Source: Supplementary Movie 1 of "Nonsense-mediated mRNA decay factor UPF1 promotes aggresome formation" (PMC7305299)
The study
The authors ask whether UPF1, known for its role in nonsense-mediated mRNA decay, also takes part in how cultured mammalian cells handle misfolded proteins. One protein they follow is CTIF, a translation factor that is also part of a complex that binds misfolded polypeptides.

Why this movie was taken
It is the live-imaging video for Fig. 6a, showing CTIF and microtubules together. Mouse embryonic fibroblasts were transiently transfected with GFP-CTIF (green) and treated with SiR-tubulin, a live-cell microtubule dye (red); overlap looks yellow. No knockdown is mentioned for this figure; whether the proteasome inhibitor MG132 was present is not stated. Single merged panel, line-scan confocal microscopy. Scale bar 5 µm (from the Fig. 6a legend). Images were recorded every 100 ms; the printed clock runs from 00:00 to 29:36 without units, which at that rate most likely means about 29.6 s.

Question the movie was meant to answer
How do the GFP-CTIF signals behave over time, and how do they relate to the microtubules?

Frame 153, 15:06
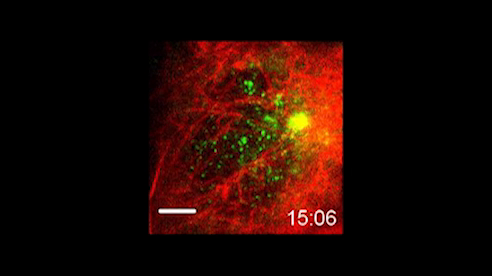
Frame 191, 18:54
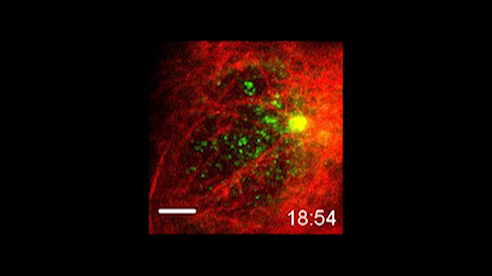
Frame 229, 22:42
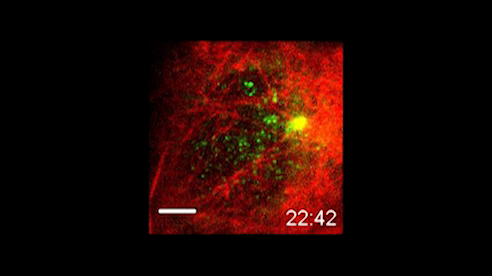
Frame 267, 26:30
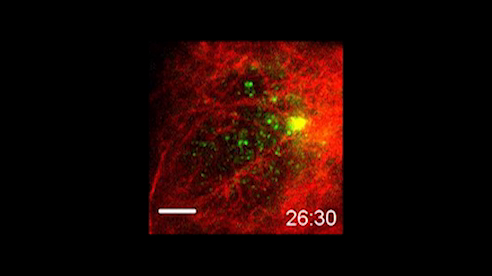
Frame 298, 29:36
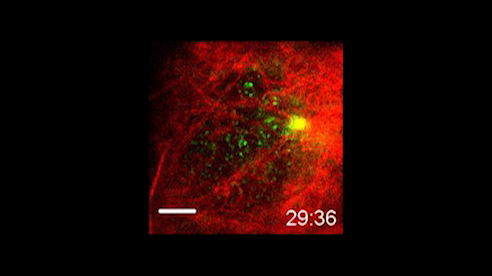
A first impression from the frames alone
CTIF bodies circle a small ring one after another instead of being delivered. Seen: from about 21:36 one CTIF body leaves the group and follows an arc around a ring about 1.3 µm across. A second takes the same path in the same sense from about 23:36, while the compact group breaks up into a streak and then separate spots. Inference: repeated use of a curved path in one direction suggests a bent or looped microtubule, or an organelle whose surface carries the bodies. Simple inward haulage to an aggresome does not predict a local loop beside the depot. If real, captured cargo could be held or sorted locally before delivery. Only two passes support it, and the bodies are dim by then.

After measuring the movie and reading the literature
Protein clumps lap a tiny one-way ring
In one of six filmed mouse cells, at one site beside the cell's waste depot, three clumps of the protein CTIF ran the same way round a hole in the microtubule mesh about 1.6 micrometres across, and two of them came back to about where they started instead of entering the depot while in view.

What cannot be tested here comes first: there is no second movie with tubulin, no organelle marker and no depth. All support comes from one site in 1 of 6 cells, so the cause of the motion and any role for it remain open.

CTIF helps carry misfolded protein to the aggresome, and the paper describes its bodies running along microtubules toward this depot and sometimes away. The first reader saw two bodies circling a small ring instead. That is real. Body A leaves a waiting group at frame 215, goes over the top, down the left and back underneath by frame 236: 278 degrees in 2.1 s. Body B covers 345 degrees between frames 229 and 259 with no backward step. An earlier body, missed by the reader, took the same path for at least 214 degrees in frames 144-161. A fourth entered, stalled near the top and slipped back a little. So three of four go most of the way round, and two of four return near the start.

The sense is strongly one-way. Over the whole movie, motion round this spot favours anticlockwise by 0.64; none of 260 other places exceeds 0.34, and reversing time flips the sign. A scan for three laps gives 1.00 here and at most 0.84 elsewhere. The bodies are not fixed to one spinning object, because A parks while B advances 70 degrees.

The tracks follow the rim of a rounded hole in the microtubule mesh that was there before the laps. Speeds of 1.6-1.9 µm/s are on the low side of the paper's 2.6 +/- 0.8. I infer that motors carry the bodies along curved microtubules round the hole. Against a simple loop, the rim is uneven, the hole partly fills in just as A and B lap, and no single looped microtubule is resolved. A hidden organelle or a path bending in depth remains possible.

'Instead of being delivered' is fair only for the seconds seen. Holding or sorting is not shown.

The other five cells show no repeated lap. The source paper does not report one: Fig. 6a is an earlier inward run, its angle measure would hide a lap, and Supplementary Figs 10-11 are rates. The nearest paper opened, PMC5482975, has vesicles stepping round one microtubule over about 80 nm. What is left as new is repeated one-way laps by separate CTIF bodies, at one site. Super-resolution tubulin with organelle markers, in many cells, would decide it.

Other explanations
1. Bodies on the surface of a hidden round organelle with microtubules packed around it (0.2; may overlap with the best explanation). For: round tubulin-poor hole. Against: nothing direct; no marker. Not excluded.
2. A helical or depth-bending track seen in projection (0.1). One plane cannot exclude it.
3. Rigid spinning of one object carrying both bodies (0.04). Against: A parks at 323-331 degrees in frames 237-242 while B moves from 80 to 150, and their separation runs 205-258-174 degrees.
4. Different bodies fading in and out around the ring (0.04). Against: a continuous bright spot in nearly every frame with small steps. For: overlap near frame 234 and merging at the end of E.
5. Confined diffusion (under 0.01): checks.
6. Drift or display (0.02): shift at most 0.3 px between frames 145 and 260. Yellow colour is not proof of tubulin on a body: red rises 21-24 for 102-104 in green, which could be bleed or compression.

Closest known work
Nearest opened: PMC5482975 (passages read). Same: vesicles on microtubules leave a straight path to get round obstacles. Differs: partial rotation about one microtubule, about 80 nm, not a 1.6 µm lap, and not CTIF or aggresome cargo. Left as new: repeated one-way near-closed laps by separate CTIF bodies at one site.
PMC7305299 (source, opened): same bodies, radial runs; no laps.
PMC10558514 (opened by search words): tracks misfolded proteins toward the organizing centre; 'circularity' there is aggresome shape.
PMC5467238 (opened by search words): CTIF binds dynactin; no circling found.
PMC11697242 and PMC3423385 (search openings only, not opened): microtubules bend and buckle in mouse fibroblasts, and are highly curved in adipocytes, so curved tracks are ordinary.
Recalled, untested: models of cargo traps and cycles in filament networks; a search did not return them.

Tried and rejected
Ridge tracking of A jumped to brighter parked spots and gave a false backward path; nearest-spot tracking checked by eye in each frame was used instead. Nearest-spot tracking lost B near frame 234, so B rests on the ridge. A after frame 243 jumps to the fourth body and was cut. One scan gave no output. Single-lap scanning gives chance hits elsewhere: not used alone. At the site that scan also gave clockwise scores of 0.77-0.81, within the chance range for single laps. No field-wide rotation: single-lap hits 16 anticlockwise and 13 clockwise, field mean asymmetry 0.007. No second ring at radii 4, 6 or 8 px. The random-walk test uses each track's own step size and tracks chosen because they lap, so its P values are too favourable; the field comparison in a check is the fairer test, though its centre was also chosen from the tracks.

